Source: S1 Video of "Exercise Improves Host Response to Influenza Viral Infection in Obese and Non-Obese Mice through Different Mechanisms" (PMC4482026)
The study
The authors fed male C57BL/6 mice a high-fat or low-fat diet, trained half of each group on a treadmill for eight weeks, then infected mice with influenza A/PR/8/34 or gave saline, and compared illness, virus load and immune defences. One defence measured was ciliary beat frequency in the trachea, used as a model for mucociliary clearance.

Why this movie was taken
It illustrates the ciliary beat recordings. Tracheas were removed and cut into rings of about 1 mm in serum-free medium. Recordings were made at baseline and again after the beta-agonist procaterol (10 µM; 30 min at 37°C, then 10 min at 25°C), and analysed over the whole field with the Sisson-Ammons Video Analysis system. This is a single greyscale view of one ring, with no fluorescent marker, labels or clock. The caption does not give the mouse's diet, exercise or infection group, or whether procaterol had been added. Frame interval and scale are not stated.

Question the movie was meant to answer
What ciliary motion, if any, can be seen in the tracheal ring, where is it, and how regular is it?

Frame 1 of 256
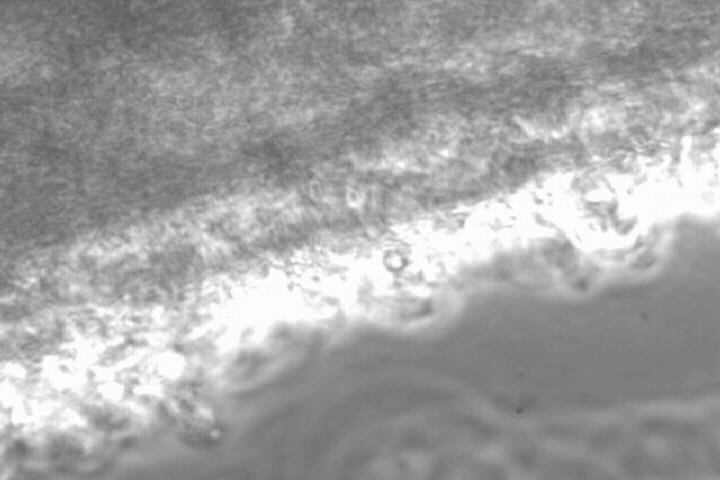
This is a living slice of mouse airway wall, kept in medium so that its cilia can go on beating without blood flow or nerves. In the mouse trachea, ciliated cells share the lining with secretory club cells, above basal stem cells. Each ciliated cell carries many motile cilia a few micrometres long, whose axonemal dyneins burn ATP to slide microtubules and bend the shaft. Neighbouring cilia beat at roughly 10-20 times a second and slightly out of phase, which pushes mucus and trapped virus toward the throat. Procaterol normally speeds this beat through beta-2 receptors, cAMP and protein kinase A, so the assay tests both resting drive and reserve. Influenza can damage ciliated cells, but this ring's treatment is unknown.

Here the thick wall grades into a ragged margin with rounded bulges facing open medium, probably the luminal epithelium with some swollen or loosening cells, although a cut edge could look similar. A small ring-shaped body at the margin may be a rounded cell or a vesicle. Individual cilia cannot be made out, partly because the margin is saturated, and one still frame cannot show beating. Repeated, local movement along this border in later frames would be the evidence for active cilia.

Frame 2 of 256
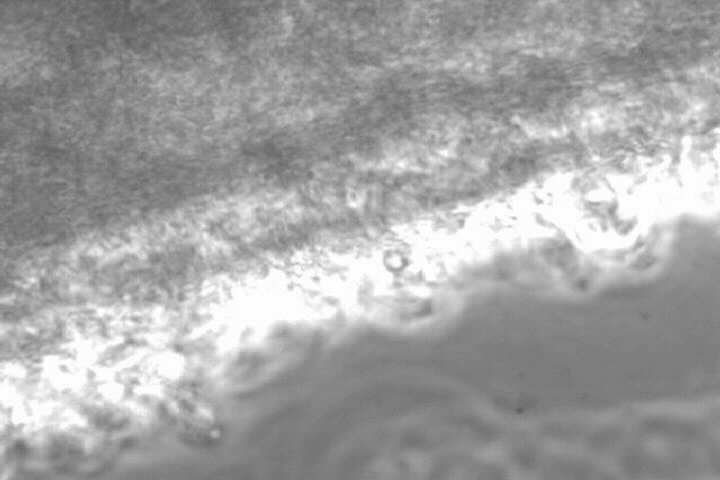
The ciliated cells are probably already beating, because the light passing through the tissue just inside the margin changes over this single step while the wall itself holds still. The ring-shaped body, the bulging cells and the outline of the margin keep their places, so the slice is neither drifting nor visibly contracting through its smooth muscle.

The fine texture in several patches of that tissue, including the oval body and the area beside it, changes two to eight times more than the open medium does, whereas the wall far from the margin barely exceeds the medium. Grain or compression would not favour one layer so strongly. Cilia bending in or over the light path would do so, because each shaft refracts light differently as it sweeps. At 10-20 beats per second, a high-speed recording would catch only a fraction of a cycle in one step. A rhythm needs the same spots to lighten and darken repeatedly, and two frames cannot yet show that.

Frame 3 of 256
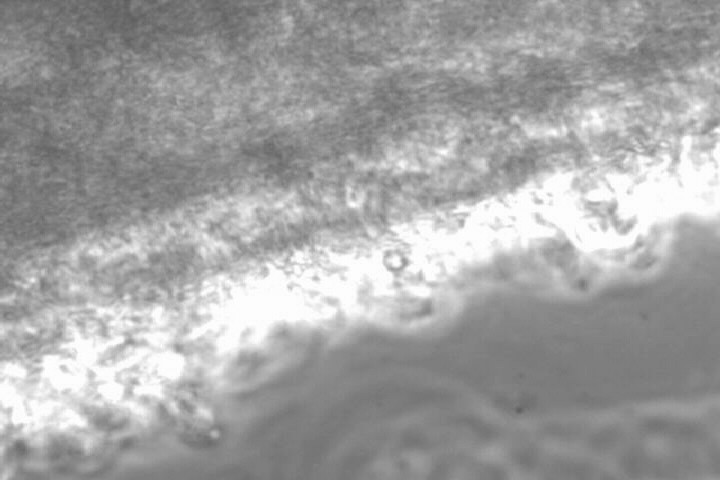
The cilia probably carry their stroke further over this step, while the wall beneath them stays put. The ring-shaped body, the bulging cells and the border with the medium all hold position, so neither muscle contraction nor drift is apparent. The ring-shaped body's stillness suggests that it is attached to the epithelium or lodged in it. If it were loose beside strongly beating cilia, it would be expected to jostle or be carried along, though one short step is a weak test.

The texture of the tissue just inside the margin now differs from the first frame more than it did one step ago. This includes the small oval body, whose centre looks slightly darker, and patches of tissue on both sides of it. A change that builds over two steps is what a bending shaft would give, while random grain would not accumulate. The open medium shows no such build-up. The pattern has not yet returned, so no rhythm can be read from three frames.

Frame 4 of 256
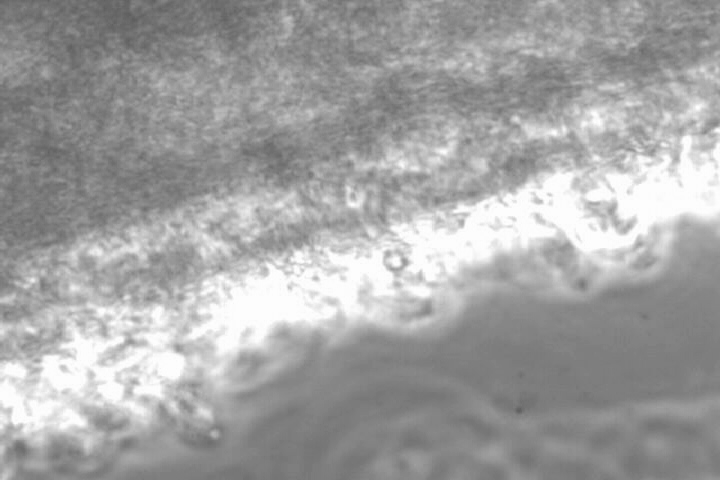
The cilia probably reach different points of the stroke at different places along the lining, while the ring-shaped body, the bulging cells and the margin keep their places. The oval body and the streaked tissue beside it now differ most from the first frame, so the oval's darker centre fits an alternation still in progress. Elsewhere in the same layer the change has levelled off, and in some patches it has begun to reverse. Lamp flicker or movement of the whole slice would affect all these places together, so neighbouring groups of cilia out of phase are the better explanation.

The medium beside the margin gives no sign of flow, since its few dark specks stay put. Active cilia would be expected to stir nearby fluid and carry free particles along, but these specks may be stuck to the glass, and one brief step allows little travel. A full cycle has not been seen at the oval body, so its regularity cannot be judged yet.

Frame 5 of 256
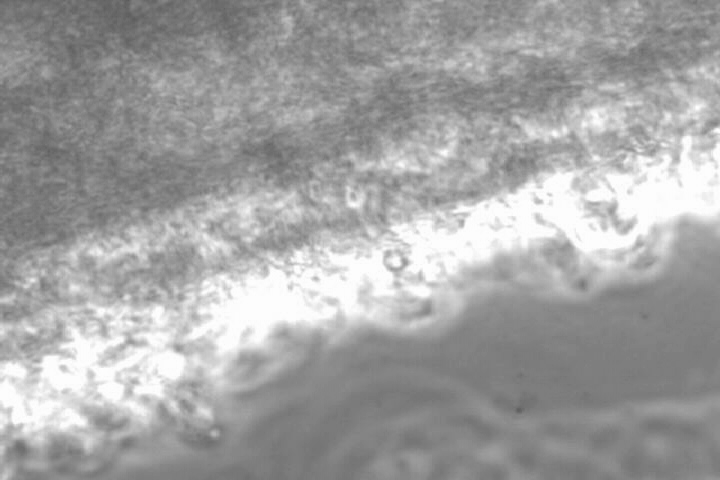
The cilia are probably swinging back, because the tissue just inside the margin begins to return to its earlier appearance. The ring-shaped body, the bulging cells and the oval body all hold position, so the epithelium is neither contracting nor being tugged visibly.

The oval body and the streaks beside it have reversed part of the change built up since the first frame. A patch slightly deeper in the wall has come most of the way back, which suggests a cycle of about four frames there. The tissue near the ring-shaped body has hardly turned yet, so beating is probably slower or differently timed there. A second, fainter oval outline beside the oval body is slightly clearer, and it is more likely a structure whose contrast shifts as cilia pass than something newly formed. An out-and-back change in fixed tissue is what a ciliary stroke would look like in a thick slice seen face-on. One return does not establish how regular the beat is.

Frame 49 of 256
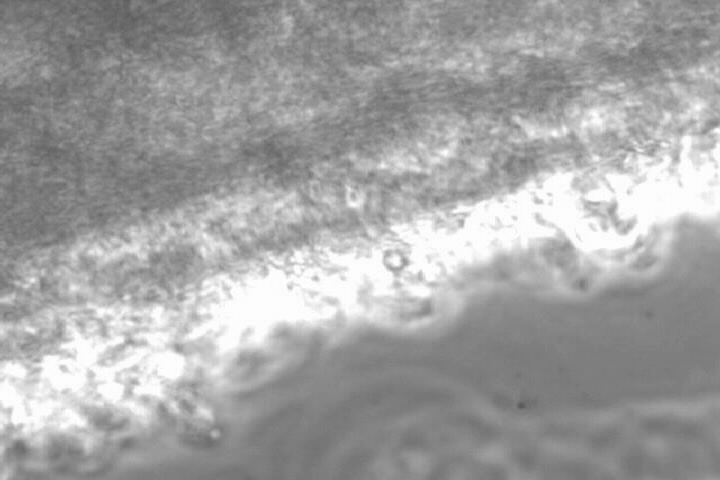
The ciliated lining beats rhythmically in place without moving the wall beneath it. The ring-shaped body, the bulging cells and the margin have not shifted after many cycles, so the tissue shows no contraction or shedding. Much of the tissue just inside the margin lightens and darkens repeatedly, and different patches keep different times. The streaks beside the oval body repeat about every 5.5 frames, a deeper patch next to them about every 4, and a strong patch farther along about every 4.4. The tissue around the ring-shaped body takes about 6, and one distant patch takes more than 9. The open medium shows none of this. A vibrating stage or flickering lamp would impose one rhythm everywhere, so separate groups of cilia are the likely source, though no single shaft can be followed.

The dark specks in the medium have shifted by about their own width or less, and not all in the same direction, which corrects my suggestion that they may be stuck to the glass. Brownian motion or weak stirring could explain this. They lie away from the margin, where ciliary flow would probably be weaker.

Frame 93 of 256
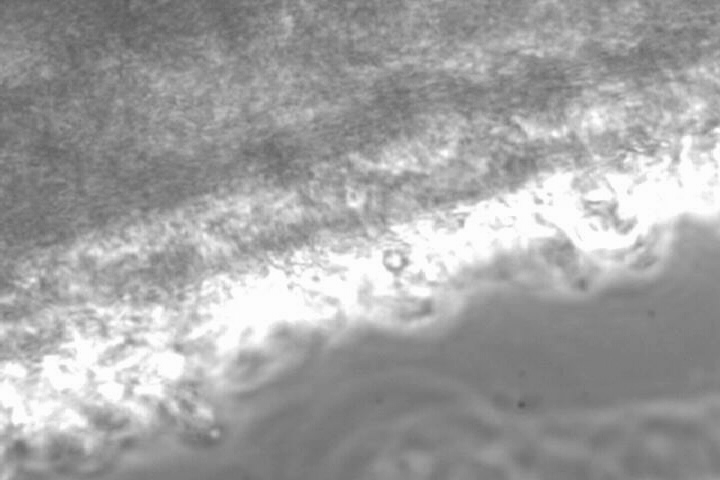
The ciliated cells keep beating with nearly the same local rhythms, so their dyneins are still supplied with ATP. The ring-shaped body, the bulging cells and the margin keep their positions and outlines, so no cell has visibly swollen or detached.

The strong patch to one side of the oval body holds its beat at about 4.4 frames, and the deeper patch beside the oval holds at about 4, which is steady pacing over ten cycles. The streaks next to the oval body repeat a little less evenly, at about 5.3 frames. Farther along on the opposite side, the tissue repeats every 5.4 frames or so, but at one point its flicker swells and then shrinks. Two groups of cilia with slightly different rates, overlapping in the thick slice, would drift in and out of step and could produce this, though a changing stroke is also possible. The saturated band could hide other active cells.

The identifiable specks in the medium have moved by less than about their own width, so any flow reaching them is weak. That does not rule out faster transport close to the cilia.

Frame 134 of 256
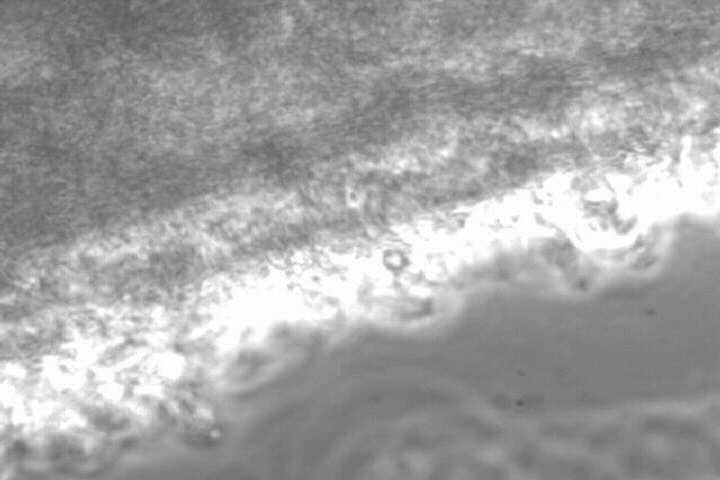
The ciliated cells keep beating across many patches of the lining, with no sign that activity is failing. Beside the fixed oval body, the near-parallel streaks running toward the saturated band change spacing and clarity about every 5.4 frames without leaving their place. Shafts anchored at their bases and bent repeatedly by dynein would do this. The streaks could be a tuft of cilia seen partly from the side, but cell edges distorted by cilia above them would look similar.

The strong patch farther along still repeats about every 4.4 frames. The tissue around the ring-shaped body now shows a cleaner rhythm than before, near 5.9 frames, perhaps because one group of cilia dominates the view. The ring-shaped body and bulging cells remain in place, so the epithelium is not visibly contracting or shedding.

The specks in the medium have shifted by less than about their own width, mostly in a similar direction. That hints at slow fluid creep, but medium drift could also cause it, so it is not evidence of ciliary transport.

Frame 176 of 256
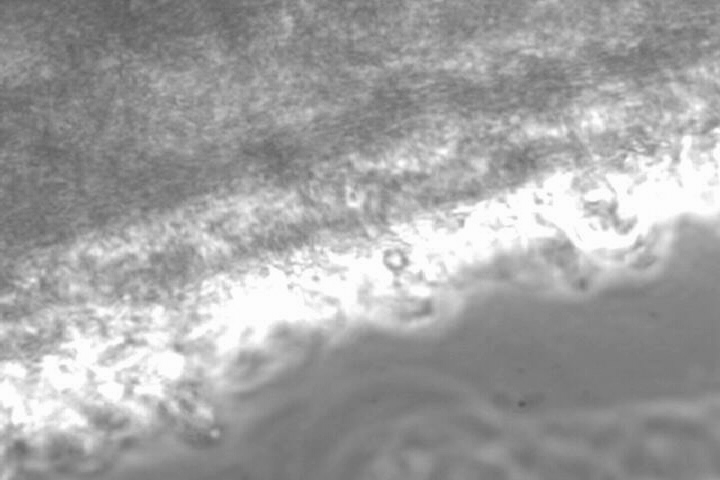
The ciliated cells keep beating throughout, while the view through one small area of the lining changes more slowly. On the side of the oval body away from the strongest patch, tissue near the saturated band darkens slightly between about frames 156 and 176 and stays dark. At that point the flicker is smaller than before, but the surrounding patch still repeats every 5.4 frames or so. The cilia there have therefore not stopped. Mucus, a cell edge or a small local focus change could have altered the light, and the movie cannot tell these apart.

The strong patch on the other side holds its beat at about 4.4 frames, whereas the streaks beside the oval body now repeat slightly faster, at about 5.1 frames. The oval body, ring-shaped body and bulging cells stay in place, so the wall is not contracting or shedding.

The identifiable specks in the medium have moved by about half their width, with small differences in direction. The faint smudges flanking the largest speck are probably out-of-focus particles or debris, and they show no directed transport.

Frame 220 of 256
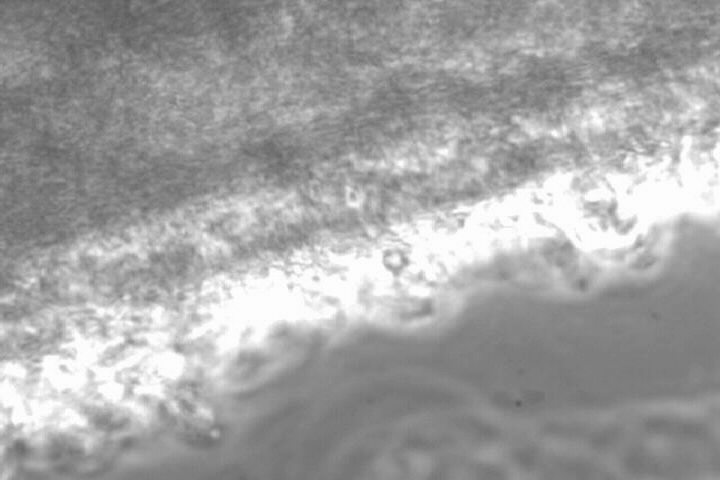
The ciliated cells keep beating in their separate patches, and the lining shows no general loss of drive. The near-parallel streaks beside the oval body have slowed again to about 5.6 frames per repeat, so this group wanders by roughly a tenth. The strong patch farther along stays at about 4.4 frames and the deeper patch beside the oval body at about 4. The tissue around the ring-shaped body keeps a clean rhythm near 5.9 frames. Groups sharing one slice and one medium thus differ in steadiness. The cause may lie in the cells themselves, or in overlapping cilia seen together.

The area that darkened earlier remains dark, and the tissue around it still flickers every 5.3 frames or so. The ring-shaped body and bulging cells keep their places, so the wall shows no contraction or shedding.

In the medium, the largest speck has shifted by about half its width one way, another has moved slightly the opposite way, and a third has barely moved. These mixed directions weaken my earlier suggestion of a shared creep, and fit Brownian motion or weak local stirring better.

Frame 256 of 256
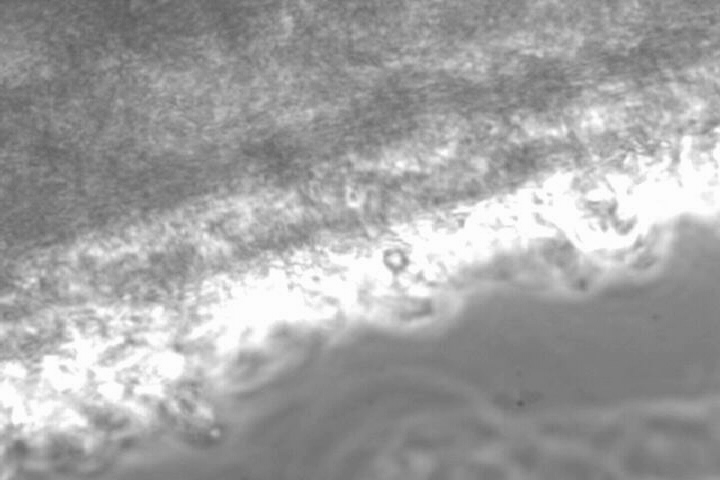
The ciliated cells are still beating as the recording ends, with no general loss of drive. The streaks beside the oval body repeat about every 5.5 frames, the strong patch farther along about every 4.4, the deeper patch about every 4, and the tissue around the ring-shaped body about every 5.9. These differences between neighbours are close to those at the start. Each patch therefore probably contains its own group of cilia, paced by its own cells, while a shared disturbance would have pulled them to one rate. Within a patch, small areas lighten at different moments, but no wave can be seen travelling clearly along the lining.

The ring-shaped body, the oval body and the bulging cells keep their places and outlines, so contraction or shedding is not apparent. The three clearest specks in the medium shift by only about a third of their width or less in different directions, which again fits Brownian motion or weak stirring. The movie therefore supports regular local beating inside the margin. It does not show a procaterol effect or effective mucus transport.

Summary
Motile cilia, bent by ATP-driven dyneins, normally push mucus and trapped virus along the airway lining. In this slice, rhythmic light-dark alternation fills much of the tissue just inside the margin from frame 1 to 256, most likely cilia beating in place. It extends into parts of the saturated band, fades deeper in the wall and is absent from the open medium. The wall, bulging cells and oval body stay fixed, and the ring-shaped body stays within about a twentieth of its width, so muscle contraction or shedding is not apparent.

The lining is a mosaic of patches with different rhythms, mostly repeating every 4 to 7 frames, with one near 9.5. The strongest patch repeats every 4.4 frames and completes about 58 cycles. The streaks beside the oval body repeat every 5.1-5.7 frames, and the tissue around the ring-shaped body about every 6. Near the kymograph line the rhythm is about 5.4 frames and lasts to the end. It weakens at one depth as that spot darkens around frames 156-176. The specks drift slightly, so no strong stream is seen. Real times are unknown.

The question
Largely answered. Ciliary motion is very probably present, as anchored flicker across many patches of the tissue just inside the margin. It is visible within the first five frames, when the texture changes and starts to return. Different rhythms side by side, with steady medium, argue against lamp flicker, vibration or compression. Regularity varies. The strongest patch and the deeper patch near the oval body keep their periods to about 1% throughout, while the streaks wander by about a tenth and some areas mix several rates. Individual cilia, stroke direction and travelling waves are not resolved, and saturation hides some activity. Beats per second cannot be given without the frame interval. If it were 100 frames a second, these periods would be about 10-25 Hz. Mouse tracheal cilia in other work beat at about 9-23 Hz, depending on stimulation [PMC2654158]. The procaterol state, infection group and mucus transport cannot be judged.

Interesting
1. Neighbouring patches hold different rates for the whole recording. In one study of wild-type mouse trachea, most cilia beat in unison with a consistent frequency [PMC8008965], so this slice may have weak coupling between cells, perhaps after cutting, infection or uneven stimulation. Overlapping layers of cilia are another explanation. I have high confidence in the mosaic and low confidence in its cause. Mapping frequency at several focal depths before and after procaterol would test it.

2. At the kymograph line the flicker swells and shrinks before it weakens, and the weakening is confined to one darkening spot while the surrounding tissue keeps its rhythm. Two groups with close rates could drift in and out of step, and mucus or a local focus change could dim the spot. Confidence is moderate that the cilia did not stop. Higher magnification, with the focus stepped through the tissue, would separate these.

3. One speck moves along the margin by nearly two of its own widths over the recording, the largest moves about one width toward the tissue, and a third ends almost where it began. Weak, uneven ciliary flow or medium drift could add to Brownian motion. Confidence is low. Tracking many beads near and far from the lining, with beating blocked as a control, would test it.

